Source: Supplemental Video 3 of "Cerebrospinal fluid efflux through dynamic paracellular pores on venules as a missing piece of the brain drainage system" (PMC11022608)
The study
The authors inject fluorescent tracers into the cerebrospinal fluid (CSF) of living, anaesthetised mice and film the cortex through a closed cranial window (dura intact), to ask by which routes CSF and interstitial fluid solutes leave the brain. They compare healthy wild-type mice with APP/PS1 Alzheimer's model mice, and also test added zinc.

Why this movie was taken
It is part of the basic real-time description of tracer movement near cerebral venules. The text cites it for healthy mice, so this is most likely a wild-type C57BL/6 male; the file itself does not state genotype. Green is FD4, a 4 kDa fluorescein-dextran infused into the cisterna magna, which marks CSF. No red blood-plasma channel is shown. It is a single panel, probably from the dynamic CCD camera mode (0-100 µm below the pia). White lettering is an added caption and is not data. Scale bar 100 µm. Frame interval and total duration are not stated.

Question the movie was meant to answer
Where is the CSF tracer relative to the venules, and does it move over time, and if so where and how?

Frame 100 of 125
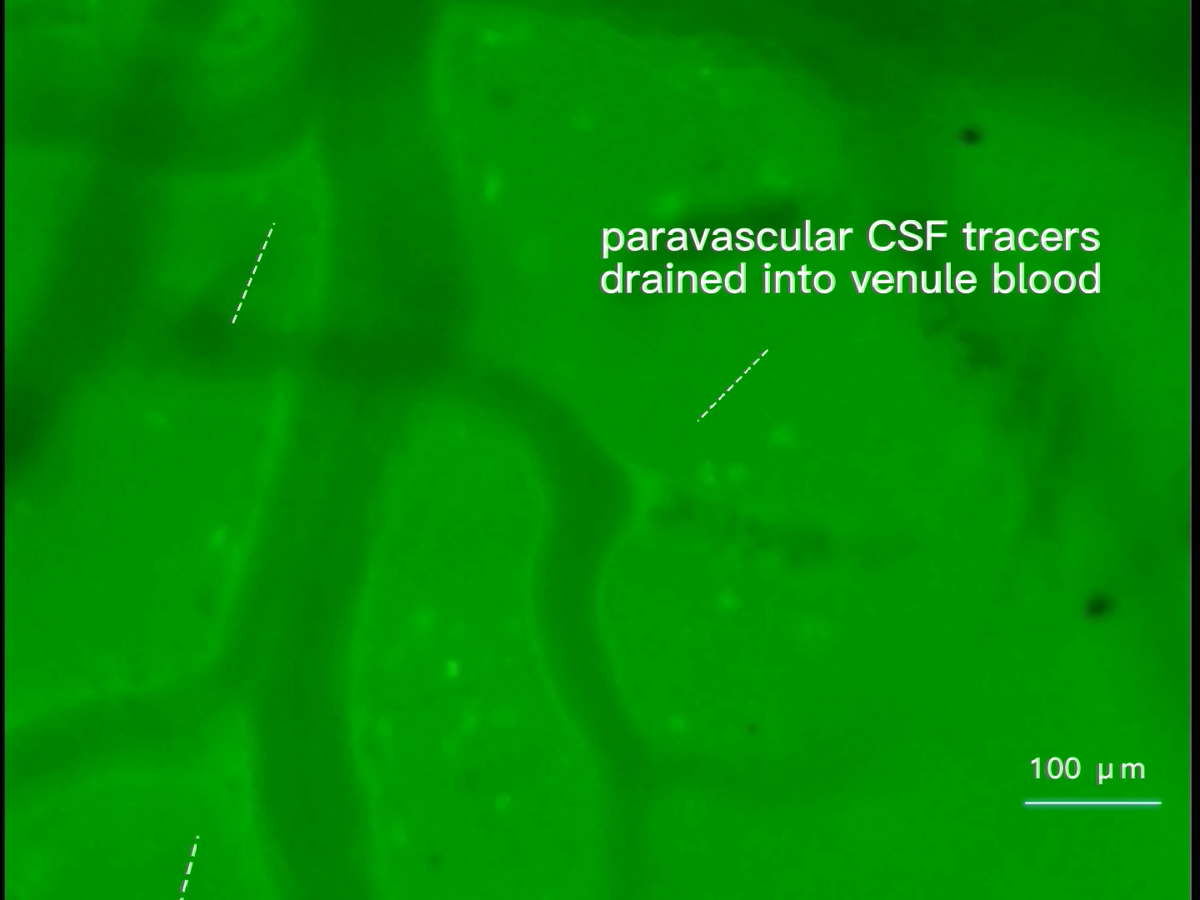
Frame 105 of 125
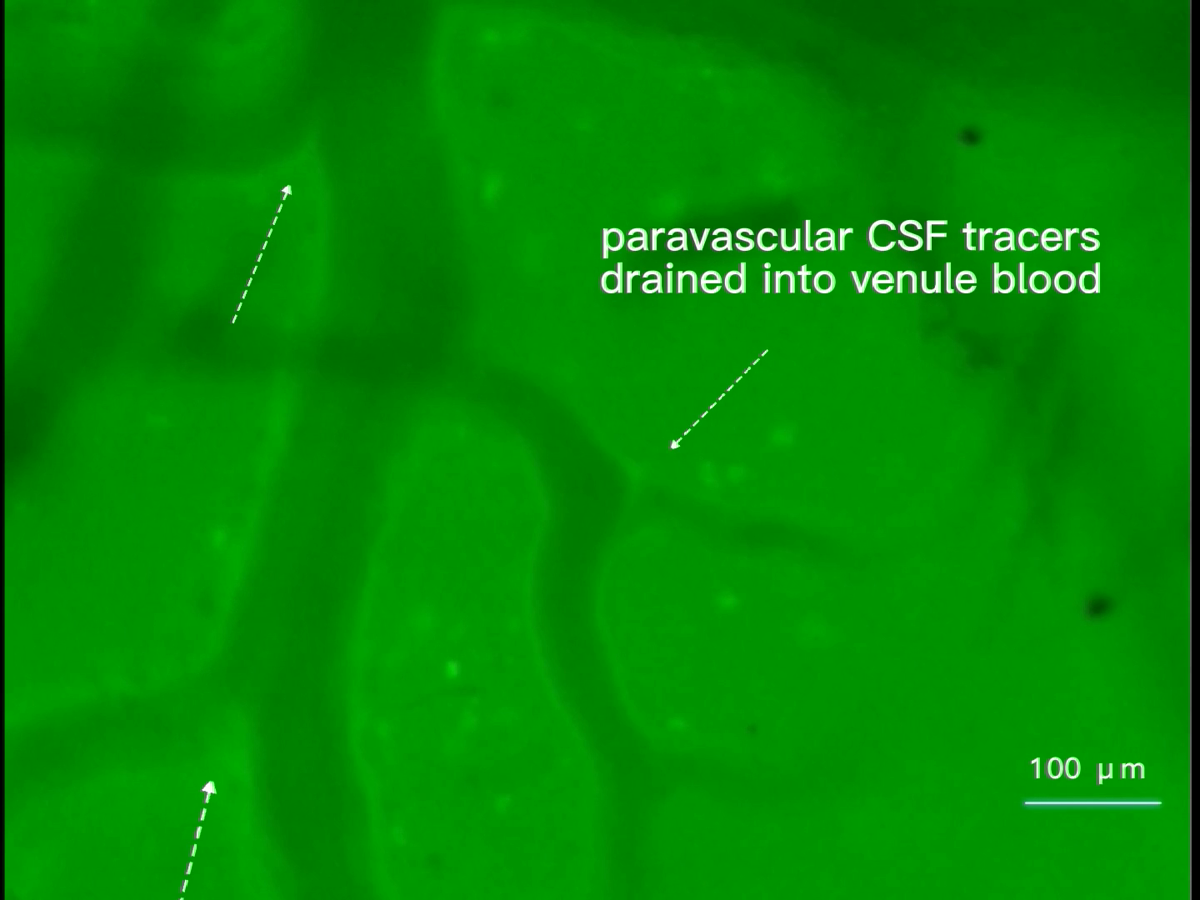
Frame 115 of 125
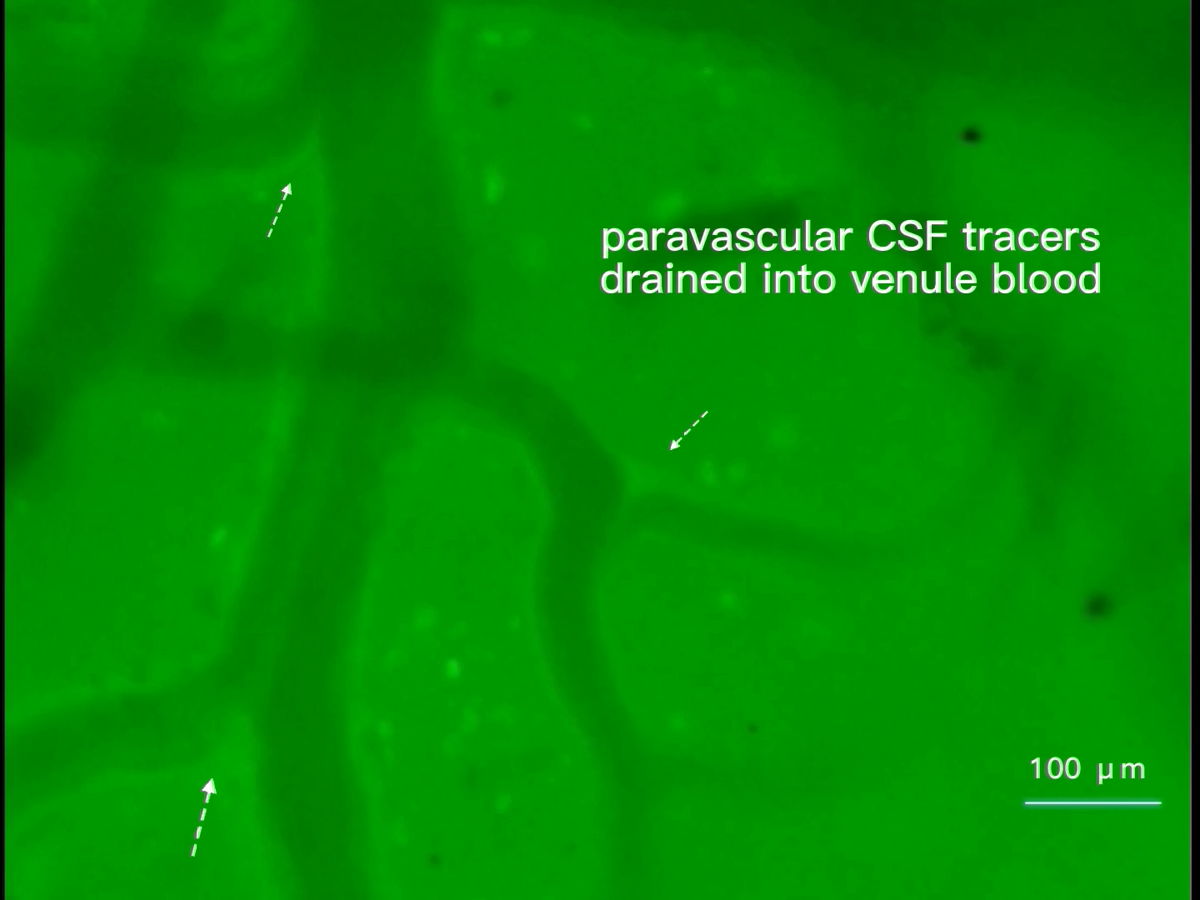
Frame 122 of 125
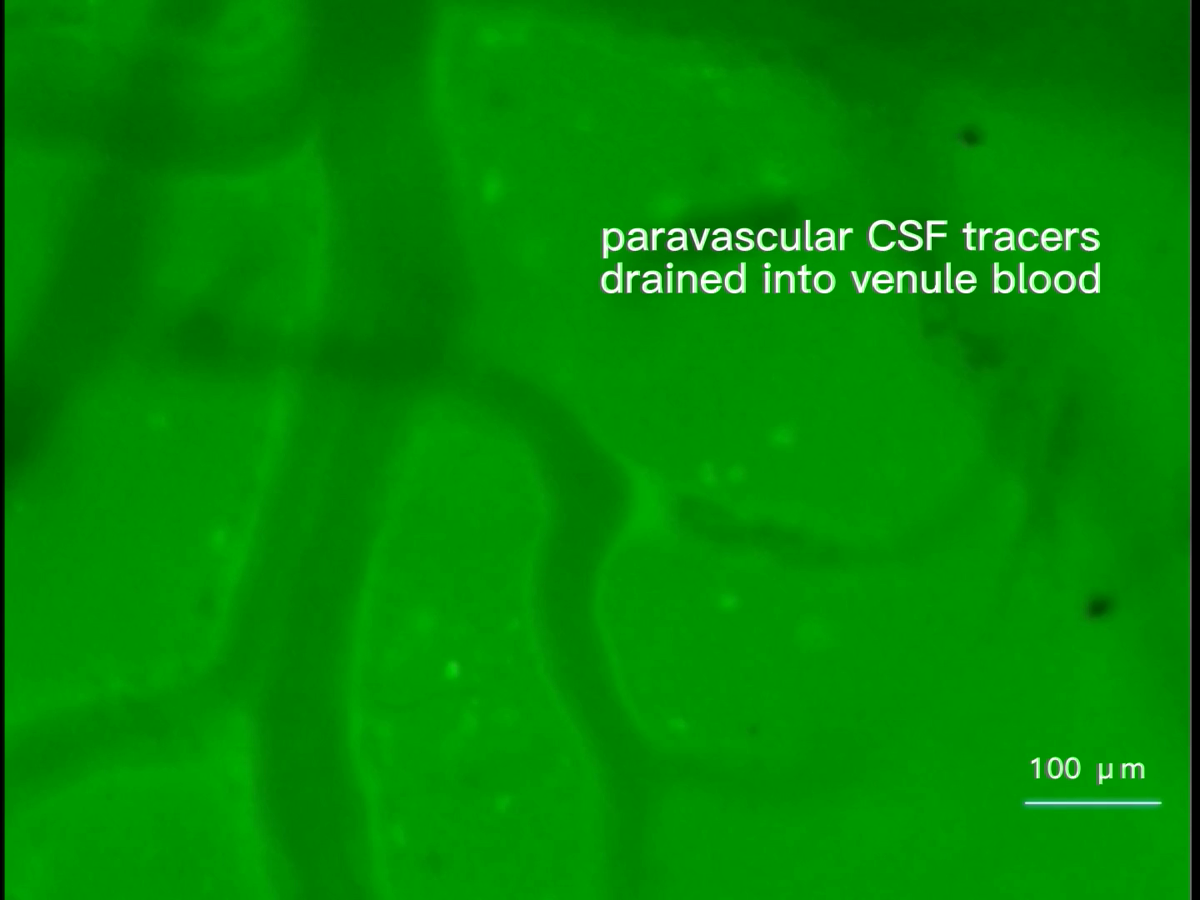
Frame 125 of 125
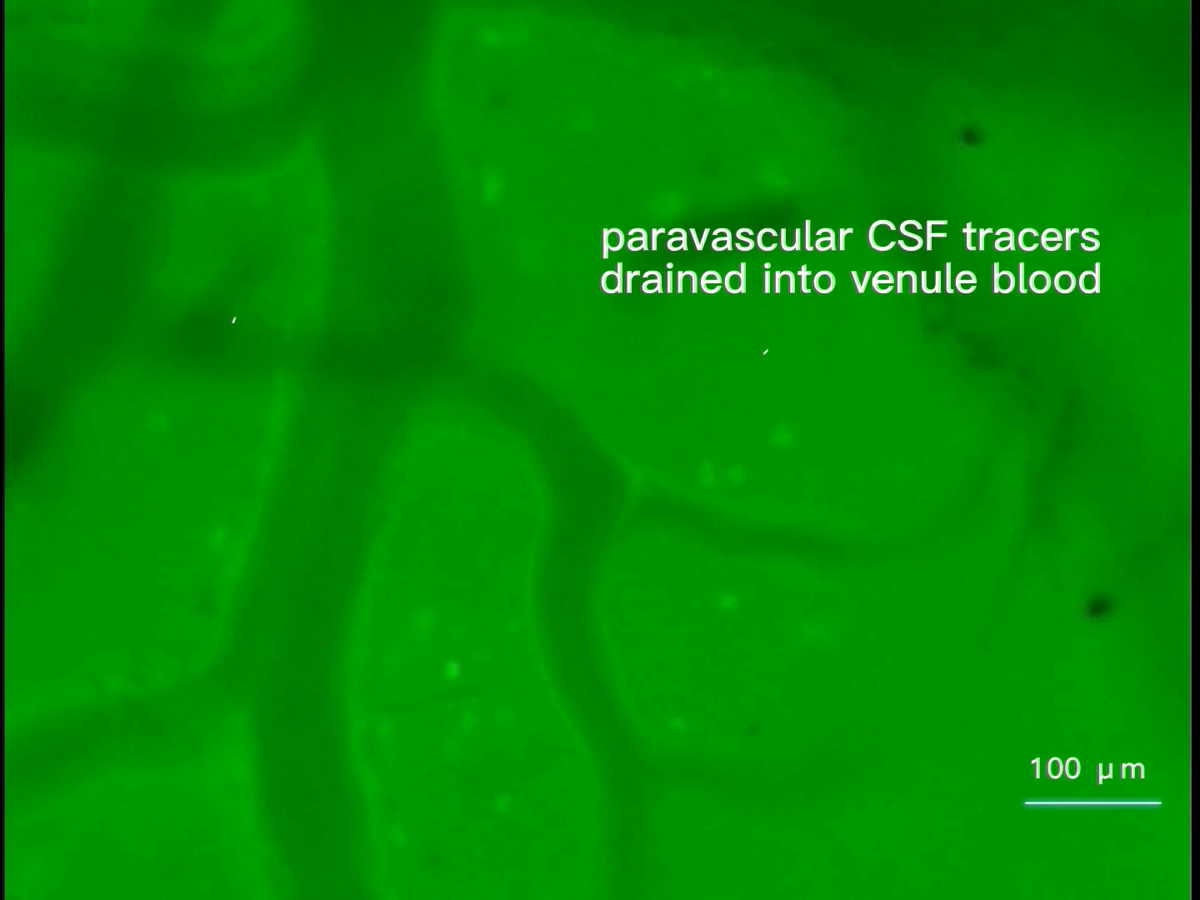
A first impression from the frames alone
Red-cell clumps shift backward, away from the receiving vein, as the mouth becomes brightest. Seen: the same clump pattern lies about 7 µm further upstream at frame 122 than at 118, while clumps advanced about 10-12 µm at frames 65-68 and 83-86. The mouth reaches its highest FD4 signal of the movie at this moment. Inference: flow briefly reverses, so replacement fluid must enter the mouth from the curved branch, from plasma separating out of the clumps, or from across the wall. A recurring backward phase could occur in every cycle and be missed by sparse sampling. Only one reversal was caught, and matching clumps between two exposures is uncertain.

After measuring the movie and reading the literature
Red cells briefly back up in a venule
In a small mouse brain vein whose flow slows almost to a stop in a regular rhythm, one red-cell pattern (1 of 3 slow pauses in which movement could be measured) shifts about 6 µm backward while the clear gap at the vein's mouth widens and brightens; why the gap brightens is untested.

Two limits come first. Backward movement was seen in 1 of 3 slow phases where it could be measured, and no test available here can say why the mouth brightens or what drives the rhythm.

The small venule that empties into the curved branch does not flow steadily. In most of the movie's 36 exposures its red-cell column is smeared. In 7 episodes, evenly spaced at five exposures, the column resolves into clumps and a clear gap opens at the mouth. Near-stop flow is the inference from this loss of blur.

Two pairs of exposures, 65→68 and 83→86, moved about 12 µm toward the receiving branch. The third, 118→122, moved 6.5 µm the other way. Its match (0.80) exceeds every match among 84 pairings of clumps from different cycles (maximum 0.59), five of five sub-windows agree in sign, and nearby tissue moved at most 0.4 µm. As a net displacement between two exposures the backward step is real.

The mouth is brightest at 122, though only slightly above frames 47 and 65; gap width stands out more. In 2 of 7 cycles a gap equally bright as the mouth lies upstream inside the venule, so missing red cells explain much of the brightness. Against this, the other 5 cycles lack such a gap, the mouth at 122 is brighter than the wall rims, and brightness fell in both forward pairs but rose in the backward one. A link between direction and brightness is therefore possible, on three pairs.

The gap opened on both sides: the receiving branch's cell border withdrew by 4-7 µm at three of the four heights measured near the mouth and below. Simple suction of branch blood should do the opposite. A third fluid source could do this; so could changed laminar layering or motion between exposures.

Video 7, the only other movie velocity-tested, shows backward steps above 2 µm in 4 of 40 steps, three without matching tissue shift; the fourth coincides with tissue shift and defocus. There, one mouth window brightened with reversal and another dimmed, so the coupling is not established.

The paper's text and Figures 1 and 2 do not report reversal; it mentions pulsation-coupled inflow in Video 7. Figures 3-5 were read only as captions. Pulsatile cortical venules under anaesthesia and occasional reversal in capillaries are published (PMC9191662). What is left as new is one venule-junction example. Its practical use is a caution: in a green-only movie, rhythmic cell-free gaps can resemble pulsed CSF injection.

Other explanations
1. Different clumps happen to match: about 7%. For: sparse sampling, one event. Against: NCC 0.80 against null maximum 0.59, 5 of 5 sub-windows same sign.
2. Tissue motion, codec or focus artefact: about 3%. For: whole-field registration jumps by 2 px in places, and differs between regions. Against: local smoothed tissue shift at most 0.4 µm, and the gap's two borders move in opposite directions.
3. Clear fluid enters at the mouth, through the wall as the authors propose or from an unseen tributary, and pushes cells both ways: about 12%. For: 118→122 both borders retreat and the gap gains 10-17 µm; if branch blood were simply drawn back its border should advance, and it withdrew. Forward pairs gained 0 and 4 µm at half height and lost 4-5 µm at the fixed threshold. Against: 1 event; area in projection is not volume; a laminar border moves with relative flow; plasma skimming and movement between exposures not excluded.
4. Reversal drives the mouth brightening in every cycle (the first reader's stronger form): about 8%. For: sign agreement in 3 of 3 pairs; one of two Video 7 windows (r = -0.29, and -0.45 one exposure later). Against: reversal in only 1 of 3 pairs; frames 47 and 65 are nearly as bright, and the pair starting at 65 moves forward; the other Video 7 window gives the opposite (+0.44, +0.56).

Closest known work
PMC9191662 (passages opened) is the nearest paper opened: ultrafast two-photon imaging in mouse cortex. Same: anaesthetised venules are strongly pulsatile with the heartbeat, and flow in some capillaries occasionally reverses. Left as new: a backward step at a venule junction, seen with a CSF tracer, with the clear gap opening on both sides (1 event). It cites Santisakultarm 2012 on cardiac- and respiration-dependent flow in mouse cortical vessels (PMC3330793), not opened and possibly closer.
PMC4256476 (passages opened): impaired venous flow in cortical postcapillary venules in experimental cerebral malaria; the passages returned do not describe rhythmic reversal.
PMC5355999 and PMC4605724 (search abstracts only): red-cell aggregates at bifurcations and in rat muscle venules; neither abstract reports this.

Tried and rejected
Looped or duplicated exposures (none). Tissue drift (at most 0.4 µm). Chance match (a check null). My first centreline missed the vessel and was replaced. Mouth-box excess is sensitive to background; it rose in 65→68 (25647→29856) although the line peak fell, fell in 83→86 (23961→6432) and rose in 118→122 (7105→77078). Bright-spot centroids were too noisy as a drift control (spread 1.7-2.0 px in y). Video 7 brightness-velocity correlation changed sign with the window: inconclusive. In Video 7 the exposures at 50, 54, 118 and 122 are defocused and tissue shifted by 1.8-2.8 µm at the step into 50, so the -6.5 µm step at 50 is less secure. Physical period and speed not computed: frame interval not given.

